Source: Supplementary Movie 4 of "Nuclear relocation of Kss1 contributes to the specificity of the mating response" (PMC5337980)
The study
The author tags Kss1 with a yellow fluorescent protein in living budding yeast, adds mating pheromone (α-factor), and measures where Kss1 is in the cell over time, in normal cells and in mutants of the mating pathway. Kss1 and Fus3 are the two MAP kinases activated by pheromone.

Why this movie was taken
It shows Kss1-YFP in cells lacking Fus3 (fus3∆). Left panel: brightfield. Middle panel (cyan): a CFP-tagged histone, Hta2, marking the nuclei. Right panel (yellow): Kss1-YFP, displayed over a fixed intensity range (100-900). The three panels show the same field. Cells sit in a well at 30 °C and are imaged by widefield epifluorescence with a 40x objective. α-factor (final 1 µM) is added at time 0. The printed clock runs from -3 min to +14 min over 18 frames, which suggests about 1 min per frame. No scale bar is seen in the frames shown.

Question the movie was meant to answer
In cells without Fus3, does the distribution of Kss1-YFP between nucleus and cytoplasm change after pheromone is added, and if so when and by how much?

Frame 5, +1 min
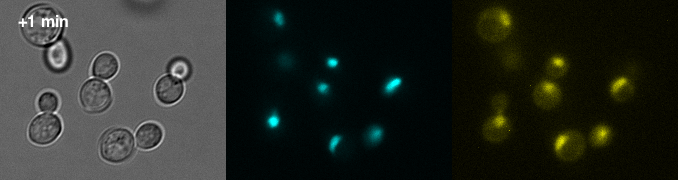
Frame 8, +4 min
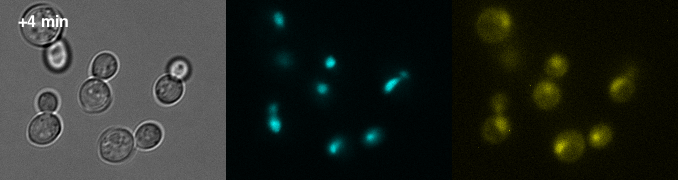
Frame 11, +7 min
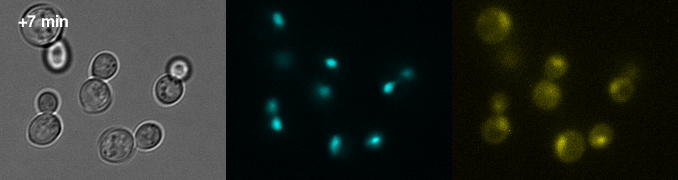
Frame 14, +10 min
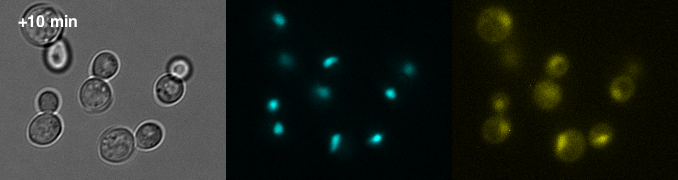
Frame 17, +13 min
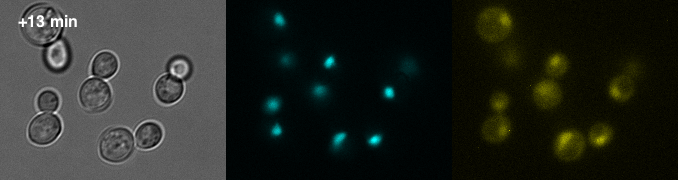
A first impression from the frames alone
Kss1 makes a fast, shared exit, then stops at a new level with about two thirds of the starting ratio. Seen: Kss1-YFP weakens over Hta2 in all the cells between +1 and +3 min, then holds for about ten minutes without recovering or emptying further. The notes give a nucleus-to-cytoplasm ratio falling from about 4.4 to about 3. Known: inactive Kss1 binds the Ste12-Dig complex. Inference: a step followed by a plateau suggests either two nuclear pools, one quickly released and one held by something pheromone does not release, or a reset of import and export rates. Because Fus3 is absent, neither the release nor its maintenance needs that kinase. The lack of recovery also means that any adaptation of the pathway within this window does not restore nuclear Kss1.

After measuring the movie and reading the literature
Kss1 partly leaves the nucleus, then holds steady
In all seven well-focused yeast cells without the kinase Fus3, its partner Kss1 became about a third less concentrated in the nucleus within about four minutes of pheromone, and as a group then stayed level, as the source paper already plots for 875 cells.

What cannot be shown comes first. No movie gives a medium-only addition, photobleaching recovery or a dose series, so the mechanism behind the plateau is untested. One measurement goes against simple kinase dependence: with Kss1-as inhibited and Fus3 absent (Movie 8), Kss1 still falls in 6 of 6 cells, to a median of 0.71. Histone signal also drops there, and Fig. 2f shows a partial fall as well, although the text says inhibition blocks export.

The observation itself holds. In Movie 4 the nuclear-to-cytoplasmic ratio of Kss1 falls in 7 of 7 in-focus fus3∆ cells, from a mean of 3.91 to 2.58, a median of 0.68 of the start. Three ways of measuring agree. The fall begins near +1 min, is four fifths done at +3 and 94% done at +4. The group plateau is flat, 0.002 +/- 0.008 per min. A step fits better than a straight line in 6 of 7 cells; cell 4, which divides, is a tie. Three cells drift down before pheromone, and histone brightness changes in three, so depth in single cells is uncertain.

It is relocation. Nuclear signal falls to 0.72, cytoplasm rises by about a tenth and median total YFP ends at 0.98. Wild type falls in 5 of 5 cells. In ste5∆ the median does not fall, although 1 of 3 cells drifts to 0.89. In ste12∆ the fall is small but present in 8 of 8.

That Fus3 is not needed for release or for the 14-minute plateau is seen directly. The two-pool and reset-transport ideas are not. The paper's mutants favour loss of a Ste12-Dig1 anchor, and nuclear Kss1 returns when both kinases are blocked (Fig. 2g), in a strain carrying Fus3-as and Kss1-as. I infer a new steady state with partial anchor loss, about 75%. The plateau above the ste12∆dig1∆ level leaves room for a retained pool, but a partly shifted exchanging pool looks the same. Lack of recovery excludes visible adaptation only for 14 minutes at 1 µM.

The source paper already reports all of this observation: Fig. 2b for 875 fus3∆ cells, Supplementary Fig. 4a for nuclear intensity, and text citing this movie. It has also run two of the reader's proposed tests, non-phosphorylatable Kss1 and Kss1 that binds Ste12 or Dig1 poorly. Only the mobility and dose questions remain. The finding is real and ordinary.

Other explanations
1. Two nuclear pools, one not released. For: the fus3∆ plateau (about 2.7, Fig. 2b) is above ste12∆dig1∆ (about 1.75, Fig. 3a), and the paper links residue to transcription. Against: a partly shifted exchanging pool gives the same curve; no mobility data; widefield blur and strain expression differences affect the comparison. About 15-20%, can coexist with the best reading.
2. Changed transport rates without anchor change. For: the small fall in 8 of 8 ste12∆ cells and a small dip of 2xNLS-Kss1 (Fig. 4b). Against: anchor mutants strongly reduce the step. About 10%.
3. Kinase-independent part of the exit. For: Movie 8, 6 of 6 cells. Against: Kss1-AeF fus3∆ flat. About 10% as a contributor.
4. Bleaching, focus or addition artefact. For: CFP changes in cells 3, 4, 7, early drift in three cells, 1 of 3 ste5∆ cells at 0.89. Against: total YFP 0.98 median, cytoplasm rises, cells 1, 2 and 6 fall to 0.65-0.74 with CFP at 0.95-1.11, Fig. 2a flat after the same addition. Below 5% for the whole step.
5. Division. Cells 4 and 5 divide. Cells 1, 2, 3, 6, 7 show no division in the sampled frames and still fall. Below 5%.

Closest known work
PMC5337980 (opened, source): same strain, same movie, same step and plateau; nothing in the observation is left as new, only the untested question whether the residue is a separate pool. PMC2219999 (opened only at passages naming Kss1, plus abstract): Fus3-GFP nuclear accumulation depends on Dig1/Dig2; the same tether idea, another kinase, opposite direction; the source's Supplementary Fig. 1a disputes that accumulation. Other search hits were seen as openings only.

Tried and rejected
Whole step as bleaching, focus or saturation: rejected. Segmentation artefact: rejected, three measures agree in 7 of 7 cells. Slow decline in place of a plateau: rejected for the group and 6 of 7 cells, not for cell 4. WT recovery as a movie-level difference from fus3∆: late slope 0.021 +/- 0.022 in 5 WT cells, not distinguishable from zero. My earlier statement that ste5∆ fully answers the medium-only test was too strong: it is another strain with 3 measured cells, helped by Fig. 2a. My earlier 85% ignored Movie 8 and is lowered to 75%.

